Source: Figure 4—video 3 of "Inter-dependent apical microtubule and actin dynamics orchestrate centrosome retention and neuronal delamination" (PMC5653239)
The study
The authors use live-tissue and super-resolution imaging of chick and mouse neuroepithelium to study how microtubules and actin are organised at the apical (ventricular) end of the cells, and what they do in delamination, the process by which newborn neurons leave the neuroepithelium.

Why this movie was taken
It follows overall microtubule behaviour in single cells in living tissue, with no drug added. Chick neural tube was electroporated and cultured as transverse slices. Cells express EMTB-GFP (green, binds microtubules), Neurog2 with a nuclear GFP (green nucleus, drives neuronal differentiation) and mKate2-GPI (red, cell membrane). Widefield, deconvolved maximum projections, one every 10 min; printed clock 0 to 200 min; many file frames are repeats. The wide panel shows the cell; the narrower right-hand panel appears to be an enlargement of its apical end, probably at the right (neither is labelled). No scale bar is visible in the frames supplied.

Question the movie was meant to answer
How do the amount and position of the microtubule label in the cell, especially near its apical end, change over time, if at all, and what does the cell process do meanwhile?

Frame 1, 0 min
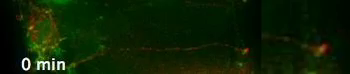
This is a newborn neuron preparing to leave the neuroepithelium, still stretched across the wall of the chick neural tube. Its cell body lies on the basal side, while a long, thin apical process reaches the ventricular surface, where, in this tissue, an endfoot is held by N-cadherin-based adherens junctions backed by an actin cable and bears a centrosome and primary cilium. Neurog2 drives differentiation. Earlier work showed that delaminating neurons constrict and shed the apical tip, then withdraw the process; this movie asks what the microtubules do meanwhile.

At 0 min the cell still appears attached. The membrane marker mKate2-GPI traces a faint, nearly continuous process ending in a small, bright endfoot, where EMTB-GFP overlaps the membrane signal, so microtubules probably extend to or gather at the tip. Along the slender shaft EMTB is weak, perhaps because few microtubules fit there. Around the cell body, membrane signal and EMTB-rich patches surround a smoother GFP-positive centre, probably the nucleus; nuclear GFP shares EMTB's channel, so microtubule content is hard to judge here. The link between cell body and process is not fully resolved. One frame cannot show whether withdrawal has begun; the endfoot's position and EMTB signal are the baseline.

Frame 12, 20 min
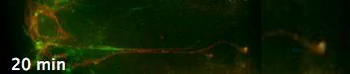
The neuron remains anchored at the ventricular surface, so withdrawal has not started, but microtubules are becoming easier to see along its process. The endfoot hardly moves in 20 min, while the process behind it bows more, which suggests slack or pushing by neighbouring cells rather than a taut pull on the tip. Within the endfoot, EMTB overlaps the membrane marker more completely than at 0 min, when membrane signal capped the apical side. Microtubules may be reaching further into the tip, though a small shift between channels could look similar.

By 20 min an EMTB-rich strand runs from beside the cell body and tapers into the shaft, probably a microtubule bundle entering the process. It supplies the cell-body link that was unresolved earlier. A second basal strand meets the same shaft, and a short arm, faint at 10 min, now ends in a small bulb before the ventricular surface. This could be a side branch or a neighbour's process running alongside; the projection cannot separate them.

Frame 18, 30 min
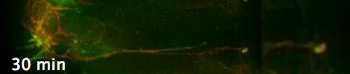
The neuron still holds its apical attachment, and EMTB-GFP is now more prominent in the endfoot, so microtubules have probably gathered there. The label forms a compact spot just behind a thin apical rim of mKate2-GPI, while the neighbouring shaft carries mostly membrane signal. The spot could be microtubules focused near the centrosome, which is not labelled here, or a narrowing tip concentrating the marker. The rim's return weakens my idea that microtubules had reached further into the tip by 20 min; a channel shift is as likely.

The bowed process has straightened without the endfoot moving basally, so the slack was reversible and not early withdrawal. A thin EMTB-bearing arm now diverges on the other side of the shaft and ends short of the ventricle, possibly the earlier short arm repositioned. This fits a flexible neighbouring process, though a branch remains possible. The EMTB-rich basal strand is no longer distinct and the shaft now joins the other strand, so my assignment of it to this neuron is uncertain. Basally, the cell bodies have changed shape and EMTB-rich spikes project outward, probably from basal processes.

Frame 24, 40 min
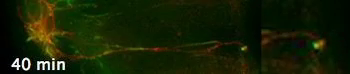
The neuron keeps its apical attachment, and EMTB-GFP in the endfoot is now concentrated on the side facing the cell body, with mKate2-GPI extending past it toward the ventricle. This second frame with a compact spot supports local microtubule enrichment near the tip, although marker crowding or a channel shift remains possible. The process behind the endfoot has arched again while the tip stays put, so the shaft is still flexible and withdrawal has not begun.

The EMTB-bearing arm that ended short at 30 min now meets the apical segment of the process, and the other strand joins it at a sharp kink. My branch-or-neighbour reading therefore needs widening: either strand could be the route to the endfoot. Along the basal part of the shaft EMTB is more evident, perhaps from microtubule bundling, and a membrane-rich swelling sits midway, possibly a varicosity or fold. The clustered basal cell bodies have rearranged, and their brightest EMTB patch has faded.

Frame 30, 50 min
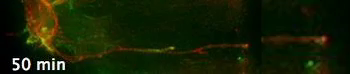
The neuron still reaches the ventricular surface through a membrane-labelled process, now straight near its tip, so withdrawal has not begun. What has changed is the microtubule label at that end: EMTB-GFP in the endfoot falls to roughly a third of its 40 min level while mKate2-GPI there is nearly unchanged, so loss of focus or a narrower tip alone would not explain it. A compact EMTB-rich spot lies to one side, slightly basal and without a visible membrane link. A spot at nearly the same place beside the endfoot was present at 0 and 10 min, when the endfoot carried its own EMTB label, so this one probably belongs to a separate structure, such as a neighbour's endfoot, rather than to a focus this neuron has lost or shed.

The EMTB-bearing arm that met the apical segment at 40 min now ends in a bulb far short of it. It has probably retracted, which favours a separate process or a side branch over the route to the endfoot. The membrane-rich shaft is the likelier route. It carries a forked swelling, and EMTB is weak along its apical half, whereas the stretch shared with the arm stays EMTB-rich.

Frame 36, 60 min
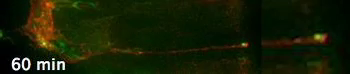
The neuron again has a concentrated EMTB-GFP signal in its endfoot, so microtubules have probably refocused there while the apical attachment holds. The label recovers to nearly its 40 min level. The compact spot sits just behind the mKate2-GPI rim, as at 30 and 40 min, and the bright off-axis spot of 50 min has faded. Because a spot had flickered at that site before, beside a labelled endfoot, its fading is more likely a change in a neighbour than this neuron's focus moving back.

The process now runs nearly straight to the ventricle and its forked swelling is gone, so that was a transient fold or varicosity. The side arm has no clear free end; a small bright spot on the shaft, further basal, may be its retracted tip. EMTB along the shaft has fallen to about half as the arm disappears, so much of the shaft label seen from 20 to 50 min probably belonged to the overlapping arm rather than to bundled microtubules in this process. Basally, the cell-body region has narrowed and its smooth, probably nuclear, centre is no longer distinct, perhaps through movement or overlap with neighbours.

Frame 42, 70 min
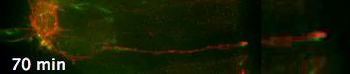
The neuron keeps its apical attachment, but the microtubule focus in its endfoot has weakened again. The compact EMTB-GFP spot of 60 min is replaced by fainter label along one side of a tip dominated by mKate2-GPI, and the tip itself has hardly moved. With strong foci at 30, 40 and 60 min and weaker ones at 50 and 70 min, the signal so far fluctuates rather than building up steadily, so my "refocused" at 60 min should not be read as a lasting gain. Microtubules may be turning over or shifting within the tip, though small movements between channels could also separate the labels.

The shaft has become wavy without basal movement of the endfoot, again indicating slack. Its membrane label is now traceable through a bend almost to the cell-body region, which supports this shaft as the route. Basally, a rounded membrane outline has reappeared, probably around a cell body, while the EMTB-rich patch below it has dimmed.

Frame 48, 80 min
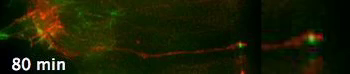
The neuron again shows a compact, bright EMTB-GFP focus in its endfoot, so microtubules have probably regathered there within 10 min while the apical attachment holds. The focus stands out against a shaft that is almost entirely mKate2-GPI, and membrane extends past it toward the ventricle, as at 40 min. Its return in about the same place argues for a recurring structure, possibly microtubules organised near the unlabelled centrosome. Its strength still fluctuates, and tilting of the tip or focus changes could contribute. EMTB spreads slightly beyond the membrane on one side, so a small channel offset is likely.

The tip has hardly moved, but the shaft now bends sharply midway and runs nearly straight from there to the endfoot. Neighbouring cells may be deflecting it, with no sign of withdrawal. Basally, the rounded outline has given way to an irregular, membrane-rich mass with short spikes, probably protrusive activity or overlapping cells, and the EMTB-rich patch beneath it has dispersed.

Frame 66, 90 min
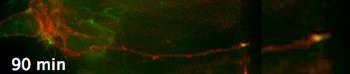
The neuron remains anchored, and microtubules probably still occupy its endfoot, though now in a longer, tapered tip where EMTB-GFP and mKate2-GPI largely coincide. Much of the label separation at 80 min was therefore probably a channel offset or tip tilt, so I would not read this as microtubules redistributing. Faint EMTB-bearing signal continues slightly apical of the brightest spot. The endfoot sits a little further toward the ventricle, but neighbouring membrane at the surface has shifted similarly, so tissue drift explains this better than growth.

The shaft is now traceable almost continuously to the cell-body region, strengthening its assignment to this neuron. It remains mostly membrane-labelled, with weak EMTB. The sharp bend has relaxed into a gentle curve, and a small swelling lies apical of its former position, perhaps a varicosity or shifting fold. Basally, the membrane-rich mass has become elongated strands, with a membrane-labelled arm pointing apically and thin processes outward, consistent with protrusive remodelling or overlapping neighbours.

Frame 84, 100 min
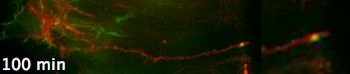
The neuron keeps its apical attachment and its microtubule-rich endfoot, so the process is still not withdrawing halfway through the movie. EMTB-GFP forms a compact spot overlapping mKate2-GPI, with a thin membrane-labelled tip continuing toward the ventricle. The spot lies very slightly more basal than at 90 min while the tip stays put, a shift too small to call microtubule transport. Two successive frames with label in the endfoot favour a persistent local enrichment over complete loss and regathering, although its apparent strength varies.

The shaft stays mostly membrane-labelled and traceable toward the cell-body region. It dips more at mid-length, where the swelling now carries short spurs, probably small protrusions or folds. A separate membrane-rich dot nearby has no visible link to it, so its origin is unclear.

Basal changes are larger: the elongated strands have spread into several arms pointing apically, and EMTB-rich strands have appeared among them, some with little membrane label. These probably reflect protrusive remodelling of several overlapping cells, so they cannot be assigned to this neuron.

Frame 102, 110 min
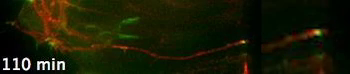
The neuron still holds its apical attachment at 110 min, and microtubules probably remain concentrated at the very end of its process. The EMTB-GFP spot is compact and bright, now closer to the ventricular limit of the tip, with only a short, faint mKate2-GPI extension beyond it. This small apical shift reverses the slight basal one at 100 min, so the focus appears to wobble within the endfoot rather than travel steadily. EMTB label has now been present there in three successive frames, which supports a persistent enrichment.

The shaft has become smoother and can be followed from the cell-body region to the endfoot. Its mid-length swelling and spurs are gone, so they were transient protrusions or folds, and its dip has shifted apically and broadened, again without pulling the tip. A small spur now sits further basal. EMTB along the shaft remains weak.

Basally, several apically pointing arms have shortened or faded, while two EMTB-rich strands with little membrane label lie further apical, still unlinked to this neuron.

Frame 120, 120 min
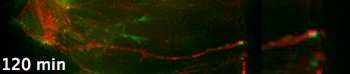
The neuron remains attached at 120 min, and its endfoot stays the most microtubule-rich part of the process that can be resolved. The EMTB-GFP spot still overlaps mKate2-GPI just behind a faint membrane-labelled tip, now for a fourth successive frame, which strengthens the case for persistent enrichment. Spot and tip both sit slightly more basal, but neighbouring membrane at the ventricular surface has shifted the same way, so tissue drift explains most of this and it is not evidence of withdrawal.

The shaft remains continuous, with little EMTB. Its basal stretch looks thicker and rougher, and a small swelling with a spur lies further apical than the spur at 110 min; this could be a travelling varicosity or a new protrusion, since 10 min sampling cannot tell.

Basally, the separate arms have given way to a broad membrane-rich mass with short, finger-like projections, probably protrusive remodelling of overlapping cells. The two EMTB-rich strands have dimmed and shifted slightly apically, still unlinked to this neuron.

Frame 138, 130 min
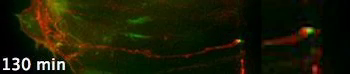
The neuron is still attached at 130 min, and its endfoot remains rich in microtubule label, now for a fifth successive frame. The endfoot looks rounder, and the process bends sharply to enter it. EMTB-GFP is stronger and lies toward the apical side, with mKate2-GPI behind it and only a faint membrane tip beyond. Microtubules may have gathered closer to the surface, but tip tilt or a channel offset could give the same split. The tip again sits slightly more basal, as does neighbouring surface membrane, so drift explains it better than withdrawal.

The shaft stays continuous, with little EMTB. Its small swelling lies further apical for a second interval, against the drift, which modestly favours a travelling varicosity over unrelated protrusions.

Basally, the membrane-rich mass has opened into interlaced strands around darker gaps, and the EMTB-rich patch on its outer edge has faded. Overlapping cells are probably still rearranging there, so this loss cannot be assigned to this neuron.

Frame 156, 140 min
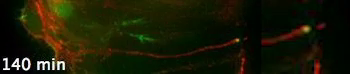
The neuron may now be shedding its apical tip, the first sign in this movie that delamination has begun. A small mKate2-GPI particle lies at the ventricular surface, separated by a dark gap from a rounded endfoot, where the faint tip was still close at 130 min. The endfoot sits slightly more basal, while nearby surface membrane has not moved that way, so drift no longer explains the shift. A thin connection below detection remains possible, and one frame cannot establish abscission.

EMTB-GFP stays with the neuron, overlapping membrane label at its new blunt end, with little evident in the particle. Microtubules therefore probably remain on the retained side of the gap. This overlap makes tilt or channel offset the likelier cause of the split at 130 min.

The shaft is smoother and its swelling has gone, so my travelling-varicosity reading gains no support. Basally, the interlaced strands have compacted. A smooth, strongly GFP-positive oval, only a blur at 130 min, is now distinct on their apical side. It is probably a Neurog2-reporter nucleus that has moved into view or focus, but no link to this process can be seen. The two unassigned EMTB-rich strands have become branched.

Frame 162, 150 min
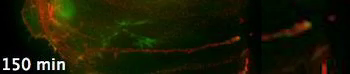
The neuron has probably shed its apical tip and begun to pull away from the ventricular surface. The gap between the blunt endfoot and the mKate2-GPI particle has widened by roughly half. The surface membrane beside it moved apically and the fading particle went with it, slightly further, while the endfoot barely followed. Tissue drift alone would have carried all three together, so the neuron has lost ground relative to the surface. This makes abscission likelier than at 140 min, though a thread below detection is still possible.

EMTB-GFP remains in the retained end, so microtubules probably still reach it, but the label there has dropped by about a third or more while membrane label has not. Some microtubules may have disassembled or spread back along the process, and a small focus change could add to it. What remains sits at the leading edge of a longer, membrane-rich swelling, with weak patches in the shaft behind. The swelling could be process membrane collecting at a freed end.

The shaft's broad dip has flattened, leaving a small kink and basal spurs. Basally, the compacted membrane mass has loosened, and one unassigned EMTB-rich strand has frayed further.

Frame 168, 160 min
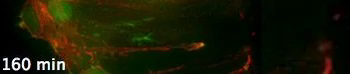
The neuron is now withdrawing rapidly. In 10 min its freed end has pulled back by a little over a fifth of the visible process length, after staying close to the surface until now, and has left the enlarged apical view. The surface membrane and the mKate2-GPI particle have shifted slightly apically instead, so drift cannot explain the retreat. The particle's staying behind makes abscission much more secure, with no connecting thread visible.

Microtubules probably remain at the retreating end: EMTB-GFP again forms a compact, bright spot there, overlapping membrane label and recovered from its dip at 150 min. Withdrawal therefore does not require losing this apical enrichment. Behind it, the swelling has lengthened and looks forked, perhaps as membrane gathers while the process shortens. The shaft has straightened and lost its kink, fitting a basal pull, though a stretch behind the swelling is faint. Actomyosin contraction or microtubule-based forces could drive this; neither is tested here.

The unassigned EMTB-rich strands have stayed behind and partly fragmented, which favours their belonging to other cells.

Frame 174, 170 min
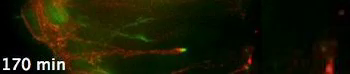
The neuron is still withdrawing, but more slowly: its freed end moves basally by roughly half of the previous interval's distance. The surface particle and neighbouring surface membrane stay at the ventricle, so this is real retraction, with the early burst perhaps reflecting release of stored tension.

EMTB-GFP has become more prominent at the retreating end, forming a compact cap at its very tip with mKate2-GPI mostly behind. Microtubules therefore probably remain gathered there and travel with the tip. The cap is brighter in total as well as in contrast, while membrane label at the tip is not, which fits bundling or accumulation; focus, tip orientation or a channel offset could contribute.

The forked swelling has slimmed into the shaft, and the faint stretch behind it is now continuous membrane, so the process had not broken. Membrane may be redistributing as it shortens.

The GFP-positive nucleus beside the membrane-rich mass has moved basally since 150 min, but its link to this process is still not visible.

The unassigned EMTB-rich strands now look longer and converge basally, so my "partly fragmented" at 160 min was probably patchy detection. They have not retreated, which again suggests other cells.

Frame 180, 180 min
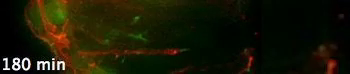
The neuron's withdrawal has slowed again but not stopped, and the microtubule cap at its freed end has gone. The thick, mKate2-GPI-rich end has moved basally by a little under half of the previous interval's distance, while a thin, faint extension bearing EMTB-GFP reaches from it to about where the tip lay at 170 min. The extension may therefore be a trailing membrane thread left as the thicker process withdrew, or a small protrusion into which some of the cap's microtubules have spread. EMTB at the end falls to about a fifth in one interval, whereas membrane label there drops by only about a fifth and unassigned EMTB-rich pieces stay visible, so bleaching is an unlikely cause. Disassembly, dispersal or a focus change remain possible. The strong EMTB enrichment is not a fixed feature of retraction. The abscised particle remains at the surface.

The shaft has straightened and smoothed, and small EMTB-bearing specks lie along and beside it. Its basal link is no longer resolved, perhaps because it leaves the focal depth. Nearby, the membrane-rich mass has become brighter and more compact, probably through cell-body rearrangement or overlap.

The unassigned EMTB-rich strands have shortened into a spot and a small branched piece, so their earlier persistence is weaker evidence that they are stable neighbours.

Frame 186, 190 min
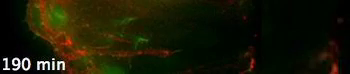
The neuron is still withdrawing, at about the pace of the previous interval and far more slowly than in the 160 min burst. Its membrane-rich end and the thin extension in front have moved basally together, while the surface membrane has shifted slightly the other way, so this is again real retraction.

The extension keeps about the same length as it travels, so it is unlikely to be a thread still tethered to the ventricle; a trailing filament or small protrusion fits better. It still carries faint EMTB-GFP, but the compact cap has not re-formed and the end is mostly mKate2-GPI. Retraction therefore continues without strong microtubule enrichment there, though focus could dim it.

The shaft again meets a membrane-bright patch near the cell bodies, so its unresolved base at 180 min was probably a focus effect. The membrane mass there has broken up, probably through cell rearrangement. A membrane-labelled strand now leads toward the branched EMTB-rich piece, suggesting that this belongs to a separate process.

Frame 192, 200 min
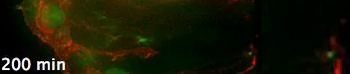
The neuron is still drawing its freed process toward the cell body, and faster again. Its membrane-rich end has moved nearly twice as far as in either of the two previous intervals, still less than half of the 160 min burst. The basal cell bodies hardly moved, while membrane at the ventricle moved slightly apically, so withdrawal is stepwise rather than steadily decaying. The thin extension is no longer visible, so it was probably a transient filament that has been resorbed or left focus. The end is now broad and irregular, and the shaft curves, with a spur further basal, perhaps as membrane gathers during shortening.

EMTB-GFP is weak at this end and no compact cap has returned. Microtubule label therefore persisted through probable abscission and early withdrawal but became much less prominent later. Focus could contribute; bleaching is a poor explanation, because the fall was abrupt and other EMTB-rich structures remain bright.

An EMTB-rich spot has appeared beside the surface membrane, along the stretch where spots showed intermittently earlier. It lies apart from the shed particle and far from the retracted process, so it probably belongs to a neighbour's endfoot. The unassigned branched piece has compacted without retreating, again favouring a separate process.

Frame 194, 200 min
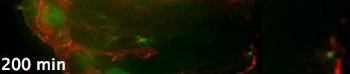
The neuron shows no new behaviour here: the clock still reads 200 min and this is the same time point repeated, so the unchanged process is not evidence that withdrawal has stopped. The movie ends with the freed, membrane-rich end roughly midway between the basal cell bodies and the ventricle, so retraction is incomplete and its final stages are not shown.

Across the movie, EMTB-GFP fluctuated strongly in the attached endfoot and was roughly twice as strong at 90 to 130 min as in the first 20 min, while membrane label there rose much less. It dipped at 150 min, recovered as the neuron made its fastest retreat, and became weak at the end only from about 180 min. Microtubules therefore probably remain in the process while it lets go, and their lasting loss from the tip does not appear to be what starts withdrawal. This is one undisturbed cell sampled every 10 min, so whether microtubules are needed for abscission or retraction remains untested here.

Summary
A newborn neuron spans the neuroepithelium, with its cell body basal and its apical process anchored at the ventricle by an adherens-junction-bearing endfoot. In earlier work, delaminating neurons in chick spinal cord constrict and shed the apical tip, then withdraw the process (PMC7892903, PMC7252506).

From 0 to 130 min the neuron stayed attached while its shaft bowed, straightened and formed transient swellings. EMTB-GFP in the endfoot fluctuated two- to threefold between frames, with strong foci at 30, 40, 60 and 80 min and weaker label at 50 and 70 min. It was then strong in every frame from 90 to 130 min. A separate EMTB-rich arm that overlapped the shaft retracted between 40 and 60 min, and shaft label fell with it.

At 140 min a gap separated the endfoot from a small mKate2-GPI particle at the surface, and it widened by 150 min, so the tip had probably been shed. The freed end then retreated by a little over a fifth of the visible process length by 160 min, about half as far by 170 min, in two smaller steps to 190 min, and further again by 200 min, when it was still well short of the cell bodies. EMTB capped the retreating end at 160 and 170 min, then fell abruptly to about a fifth.

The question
The movie answers this partly. Microtubule label in the attached endfoot roughly doubled between the first 20 min and 90 to 130 min, with large fluctuations between, while membrane label there rose by only about a fifth to a third. The swings at 50 and 70 min were also not matched by membrane label, so they are not simply loss of focus. The label stayed on the neuron's side of the gap at 140 and 150 min, with little evident in the particle, dipped by about a third or more at 150 min, and recovered in the withdrawing end at 160 and 170 min. From 180 min it was weak. Lasting loss of tip microtubules therefore does not appear to precede withdrawal.

In an untreated-vehicle movie of the same study (Figure 6—video 7) an EMTB focus also becomes prominent at the tip before withdrawal; there the display differs, so only the pattern can be compared.

Total amount is not measured: EMTB reports binding, tip shape and focus affect brightness, and nuclear GFP obscures the cell bodies. A bright, probably nuclear, GFP oval appeared among them from 130 to 140 min but could not be linked to this process. Channel offset limits fine positioning. One unperturbed cell cannot show what microtubules do.

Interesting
1. Withdrawal came as a burst after a long attachment, then continued in uneven steps. The process may store tension that is released at abscission, yet its earlier bowing suggests slack. I am confident of the timing in this cell, but not of the cause. Laser-cutting the tip before and after myosin inhibition, with imaging every few seconds, would measure recoil and its dependence on contractility.

2. The freed process ended broad and membrane-rich, and it carried a thin EMTB-bearing extension at 180 and 190 min. Membrane may gather faster than it is removed, and the extension may be a protrusion or a trailing filament. The thickening is fairly secure, the extension's identity is not. Membrane-volume measurements, endocytic markers and actin labelling could distinguish these.

3. The EMTB focus recurred in about the same place in the endfoot. It could mark microtubules organised by the centrosome, or label crowded into a narrow tip. In another cell of this study with a centrosome marker (Figure 8—video 2), the centrosome lies apical of a compact EMTB focus during attachment, passes to its basal side over about 20 min, and leads the retreat while EMTB trails as a cap and fades. The focus and cap here may be the same structure, so the cap need not contain the centrosome. Imaging centrosome, EMTB and membrane in one cell, with cytosolic fluorescence as a volume control, would test this.

